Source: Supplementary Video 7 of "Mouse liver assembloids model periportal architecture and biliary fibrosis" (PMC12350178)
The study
The authors mix hepatocyte organoids grown from adult mouse liver with single cholangiocytes (bile duct cells, from ductal organoids) and portal mesenchymal cells, aggregate them for under a day, usually on a rocking platform, then embed the structures in Matrigel and culture them.

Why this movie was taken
It is part of the basic description of how the three-cell-type structures form; Video 6 has the same caption. Magenta is membrane-tdTomato, marking cholangiocytes; green is PDGFRa-H2B-GFP, marking mesenchymal cell nuclei; white is SPY620-DNA, a live dye for nuclei. Hepatocytes have no colour label of their own listed. Brightfield is overlaid in grey. One panel, maximum-intensity projection, live imaging on a Viventis light-sheet microscope at 37 °C. The caption says imaging is from 2 days after seeding; the printed clock runs from 48 to 145 h, with frames apparently about 1 h apart. Scale bar 100 µm. The mixing ratio used here is not stated.

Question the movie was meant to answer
What do the structures and the labelled cells in and around them do over the days after seeding?

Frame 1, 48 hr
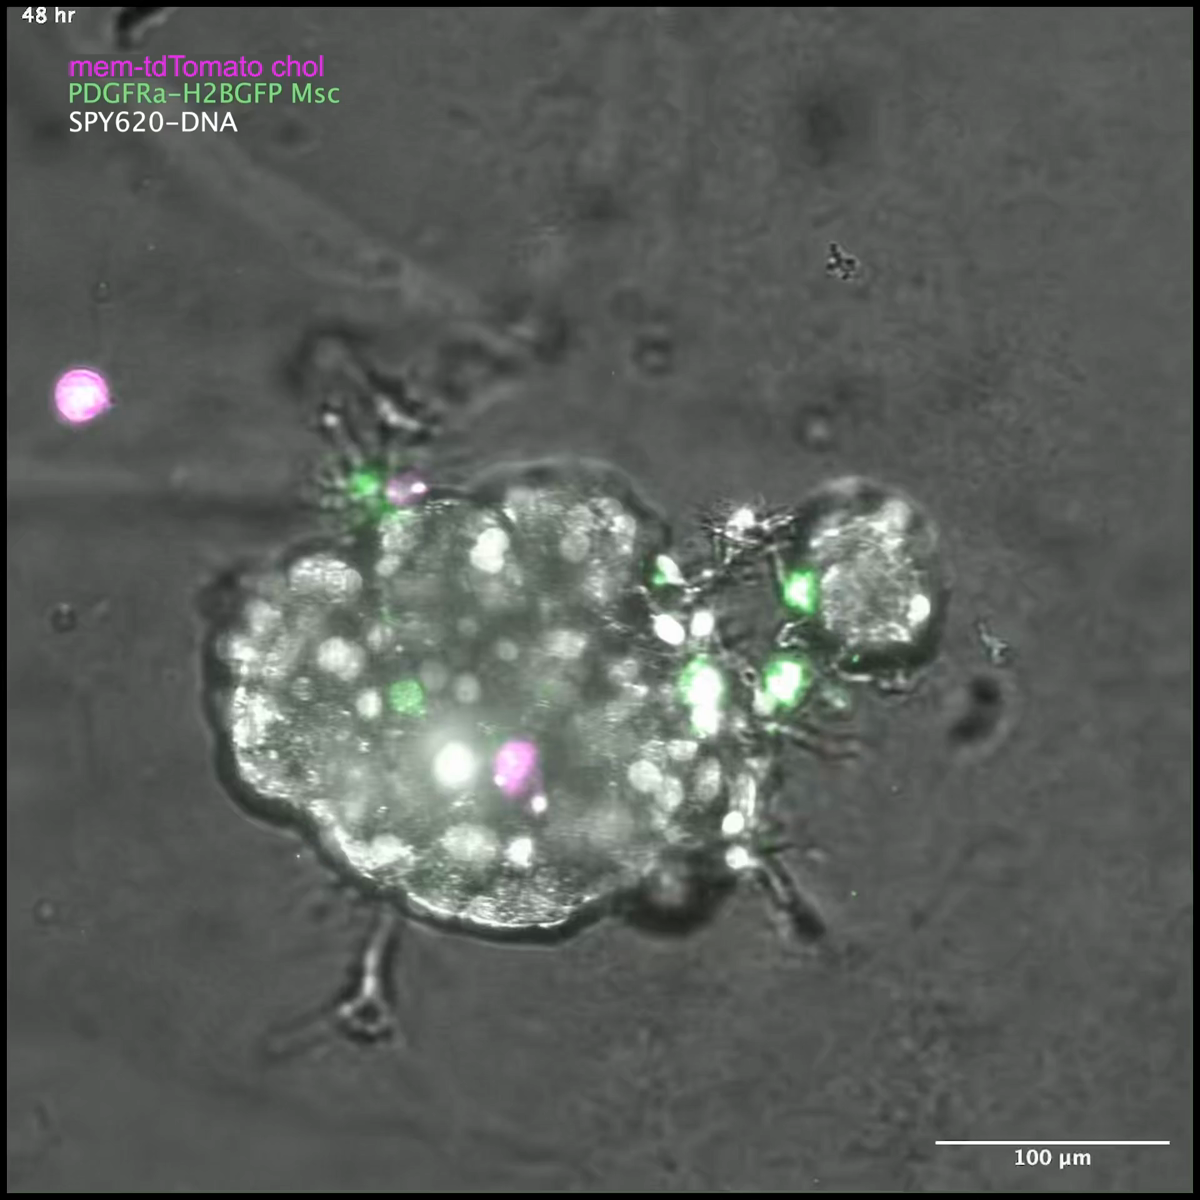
This culture rebuilds the liver's periportal neighbourhood, where hepatocytes meet bile ducts embedded in portal mesenchyme. In liver, hepatocytes secrete bile into canaliculi that drain into cholangiocyte-lined ducts, while portal fibroblasts supply matrix and signals that regulate duct cells. The movie asks whether cells mixed together and embedded in Matrigel stay, move, multiply or integrate.

At 48 h the parts are in contact but not yet organised as a portal tract. The unlabelled bulk, presumably hepatocytes, forms a compact, lobed body over 200 µm across with large, round, pale nuclei and a smooth outer border, suggesting cohesive epithelium. A smaller round structure lies beside it. Mesenchymal cells, marked by PDGFRa-H2B-GFP nuclei, concentrate in the gap between the two, where thin processes run between them and into the gel. Those processes probably belong to mesenchymal cells, but the reporter marks only nuclei. The fibroblasts may therefore be bridging the two bodies, and could pull on them.

Cholangiocytes are few: one round structure alone in the gel, one cell overlapping the large body, and a small tdTomato-positive one beside a mesenchymal nucleus at its edge. The lone structure is about 26 µm across, large for one duct cell, so it may be a tight cluster, although no borders are resolved inside. None forms a duct. The projection cannot tell whether the overlapping cell is inside or on the surface.

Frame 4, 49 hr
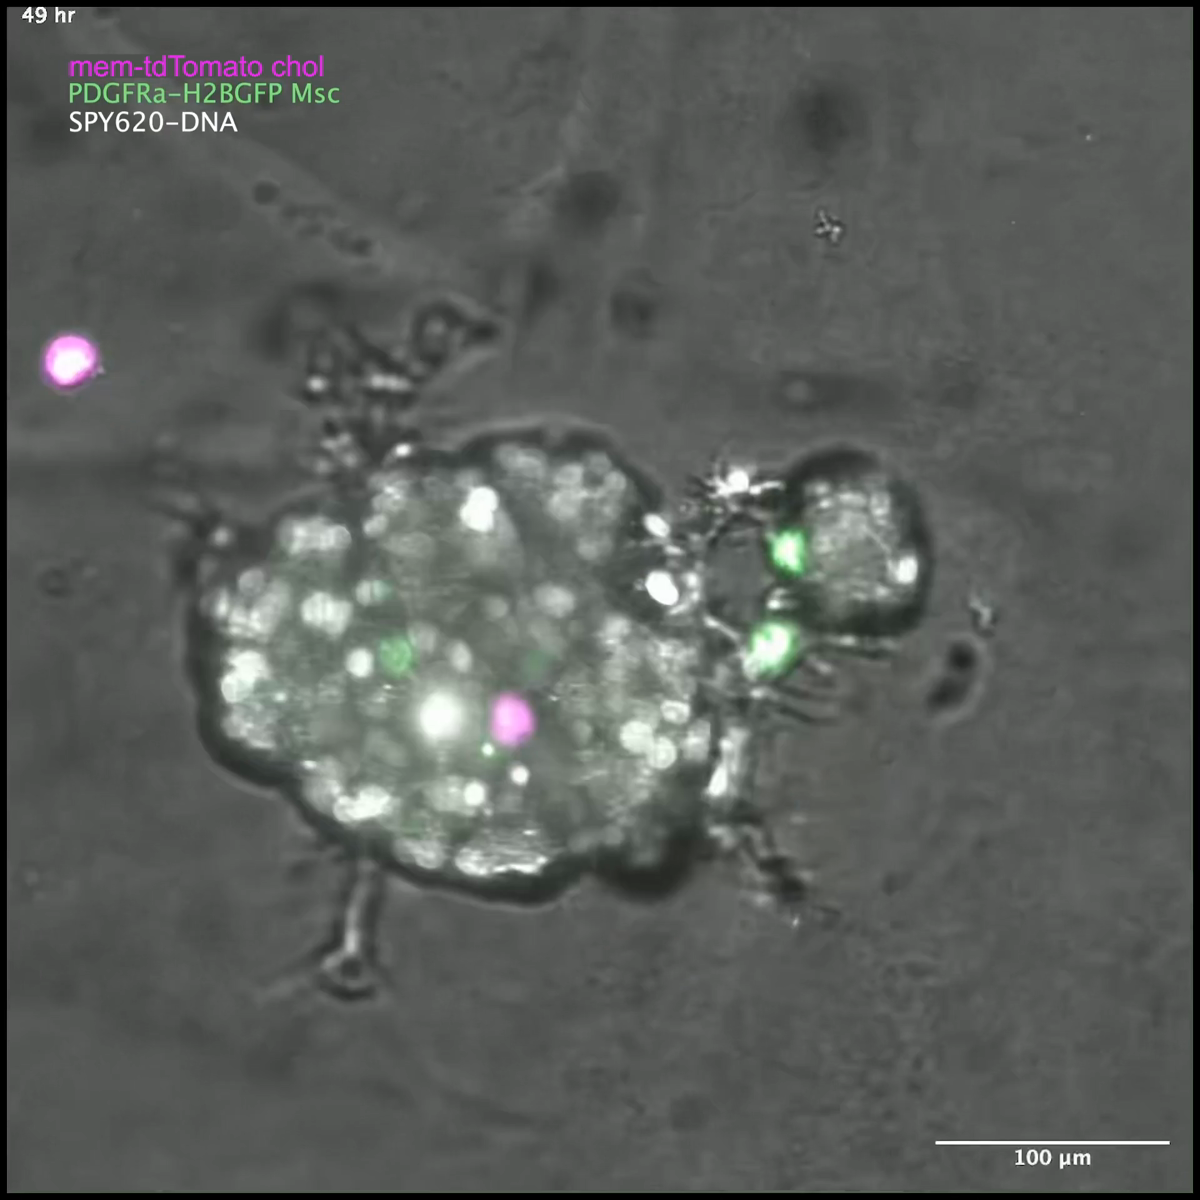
The assembly holds its shape over this hour, and the cells that can be followed barely move relative to one another. The lone cholangiocyte, both epithelial bodies and even loose debris shift together, so this is drift of the gel or stage, not migration. The gap between the bodies has not narrowed, so the mesenchymal cells show no net pull yet.

The cholangiocyte overlapping the large body changes slightly. It goes from elongated to rounder and shifts by only about 5 µm away from two small, bright DNA spots that keep their places. It may have retracted a protrusion, though it could also have turned in the projection. The spots are probably condensed nuclear fragments from dying cells.

Several labelled cells vanish at once: the brightest PDGFRa-H2B-GFP pair in the gap, and the mesenchymal nucleus and small cholangiocyte at the upper edge. Simultaneous loss alongside the drift suggests they left the imaged depth, although death or rapid migration cannot be excluded. Apparent cell counts are therefore unreliable here.

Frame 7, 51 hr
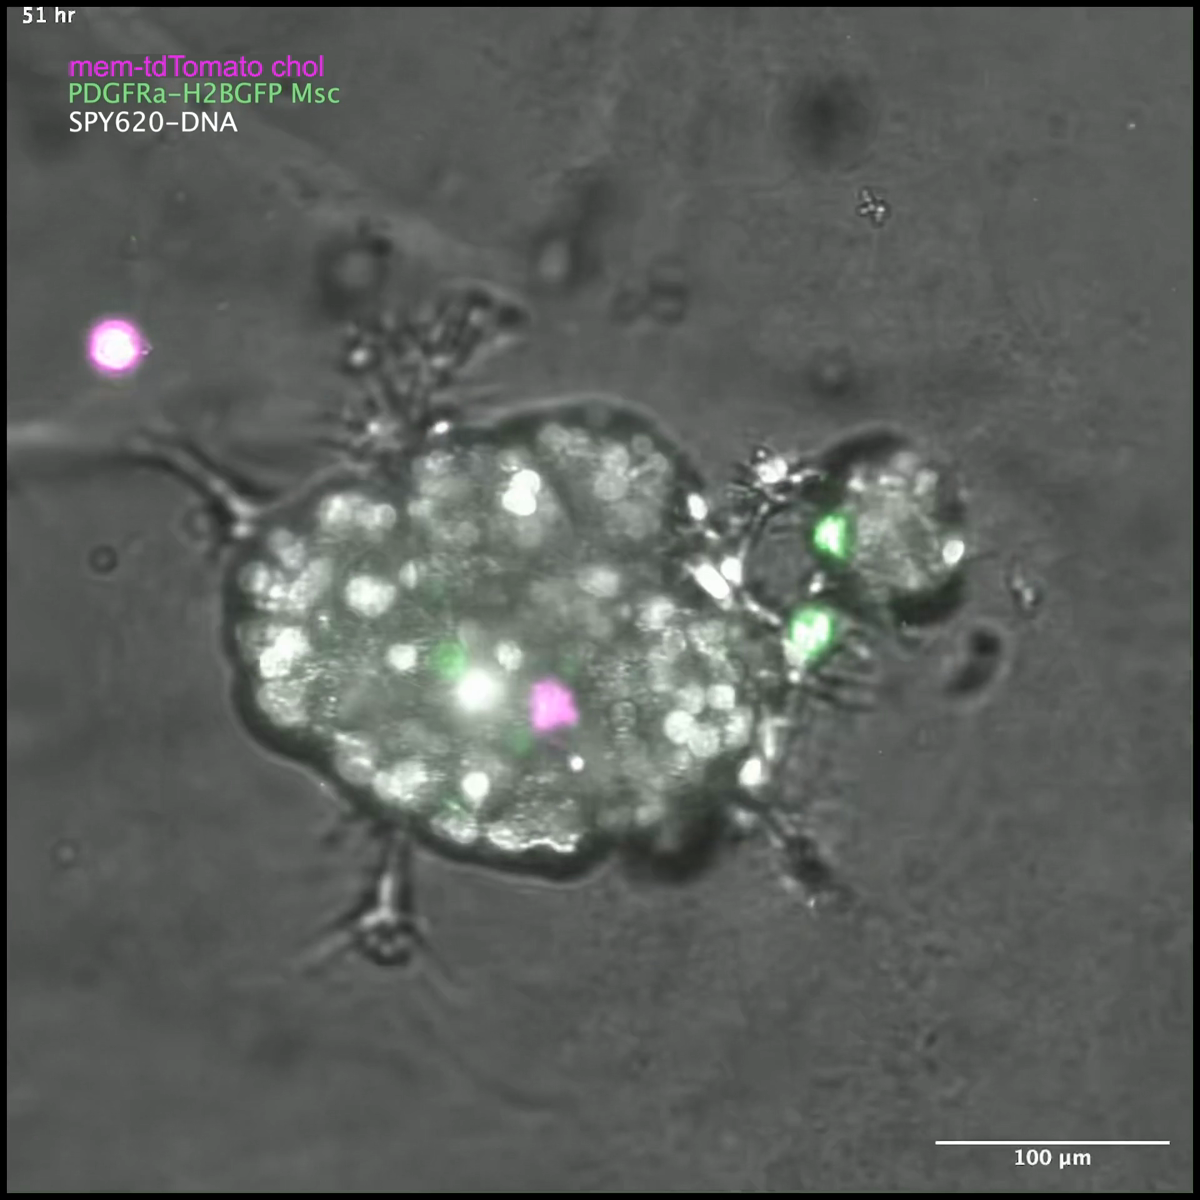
The cholangiocyte overlapping the large body changes shape without migrating. By 50 h its rounded outline has become broader and angular, and it stays so at 51 h, while it keeps its place within the body once the shared drift is removed. It has probably begun to spread or push out short protrusions against its neighbours, so the earlier rounding was not lasting; a small change of focus could exaggerate the corners. The cholangiocyte alone in the gel stays round, which fits the idea that spreading depends on cell contact, though two cells cannot establish that.

Inside the body, a PDGFRa-H2B-GFP nucleus shifts roughly 8 µm toward the cholangiocyte's level. Nearby DNA-stained nuclei also shift, some in other directions, so passive rearrangement or slight rotation is as likely as attraction. The two mesenchymal nuclei in the gap hold position, and the gap stays open, so there is still no net pull.

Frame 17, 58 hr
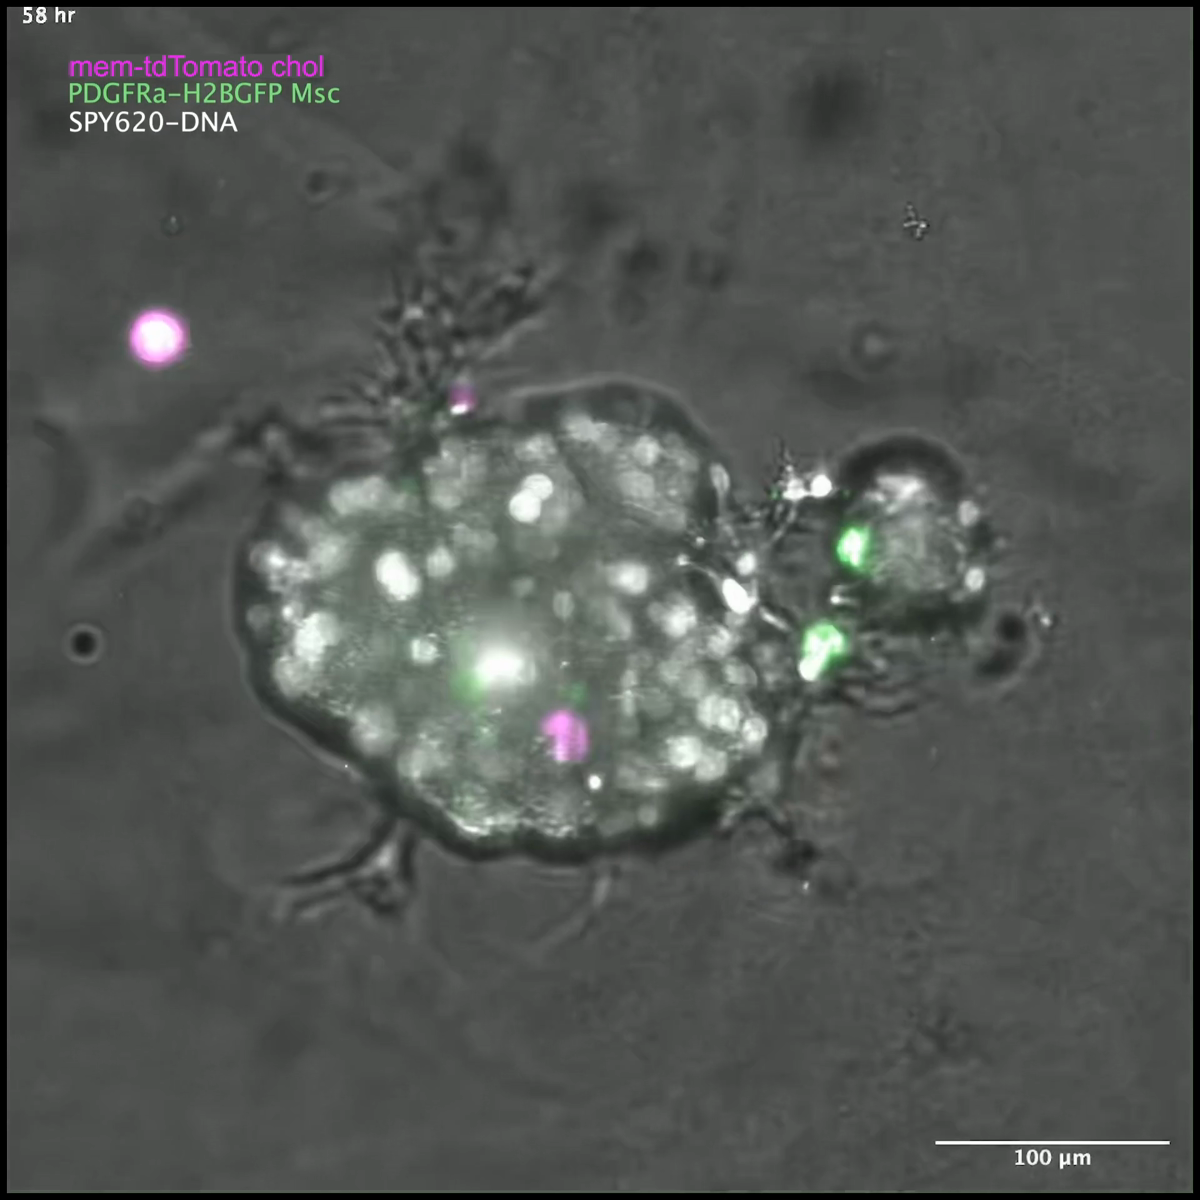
The outer cells are remodelling while the large body smooths, so this assembly is dynamic at both surface and core. On the body's lower side, a process that pointed straight out into the gel leans over and spreads into longer branches, mostly after 54 h. The process at the opposite shoulder shortens and gives way to one on a different path. Probable mesenchymal cells are thus likely probing the Matrigel and renewing their grip. The notch between lower lobes fills in, as expected if cohesive epithelium rounds up, although a focus change could contribute.

The cholangiocyte in the body now moves about 10 µm toward the lower margin, mainly between 54 and 56 h, and narrows. Neighbouring nuclei shift in differing directions, so crawling and being carried by rearrangement both remain possible. The lone cholangiocyte stays round.

The small tdTomato-positive cell or fragment reappears at the upper edge, supporting its earlier loss as a depth effect. The gap remains open.

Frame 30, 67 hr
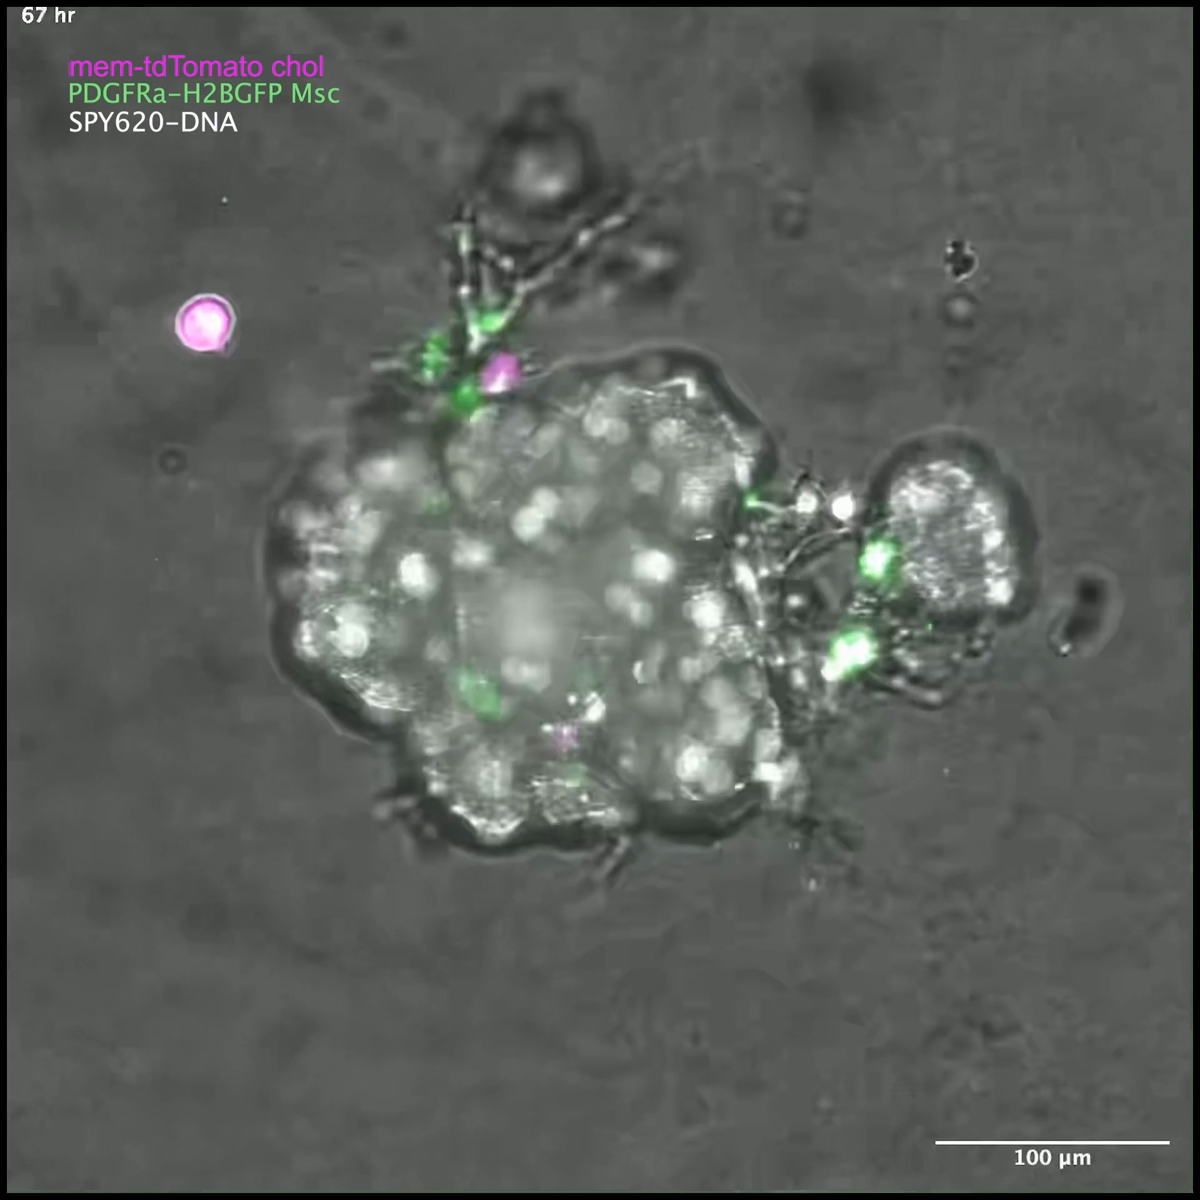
The cholangiocyte inside the large body is probably dying. It keeps its place and stays broad until about 62 h, then becomes compact by 64 h. At 65 h it looks ragged, with bright DNA-stained specks on it, and by 67 h only a faint tdTomato remnant remains beside the specks. Condensation, then fragmentation, fits apoptosis. The imaged depth also changes near 67 h, but the specks appear earlier and neighbouring nuclei remain visible, so loss from view alone is less likely.

The small tdTomato object at the upper edge now appears as a whole cholangiocyte beside several PDGFRa-H2B-GFP nuclei. Those nuclei appear almost at once, so they were probably already there at another depth; whether they support this cell is unknown.

Below the body, the branched process shortens steadily into a stub, as if its cell were retracting, while straight processes above extend outward. The lower lobes are notched again, so the earlier smoothing was not lasting rounding. The gap remains open.

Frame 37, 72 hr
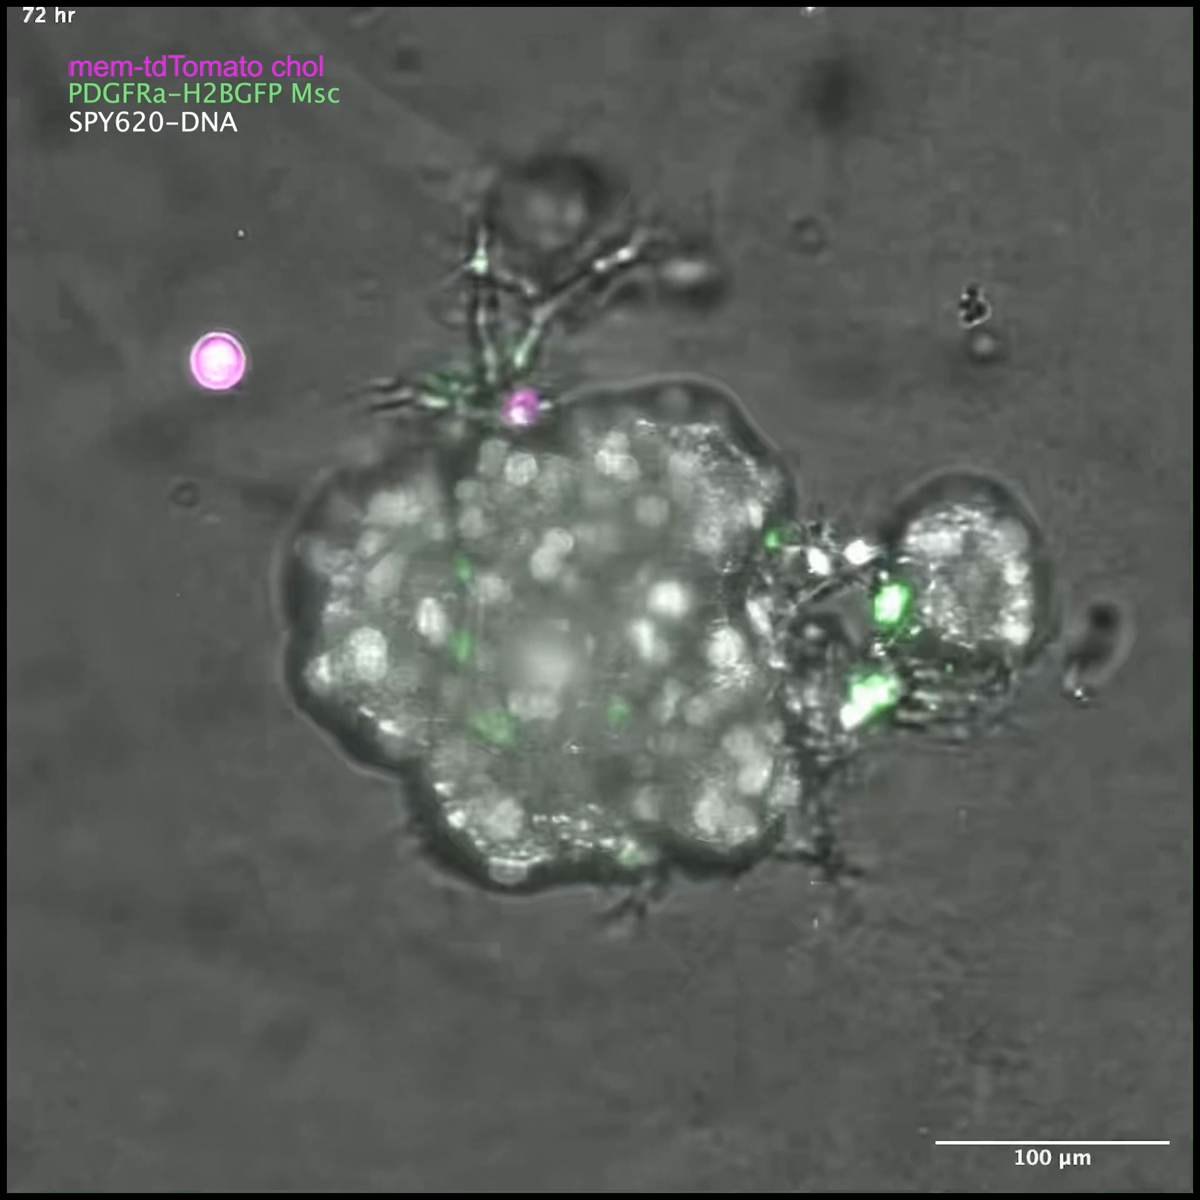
The large body appears to be clearing what is left of its dead cholangiocyte. The tdTomato remnant shrinks at 68 h and is gone by 69 h, and the DNA specks fade soon after. This order fits apoptotic debris being broken down, perhaps after neighbours engulf it, but engulfment is not visible and a depth change could help hide it.

More PDGFRa-H2B-GFP nuclei emerge within the body's outline from about 70 h, two of them elongated and roughly in line. They brighten in place rather than crossing the edge, so mesenchymal cells were probably already there at another depth, inside or over the surface.

At the upper edge, the reporter signal now lies along processes extending into the gel, strengthening the view that these belong to mesenchymal cells; one process lengthens modestly. The adjacent cholangiocyte remains compact and in place, so contact with these cells has not yet made it spread or divide. The body has hardly grown and the gap remains open.

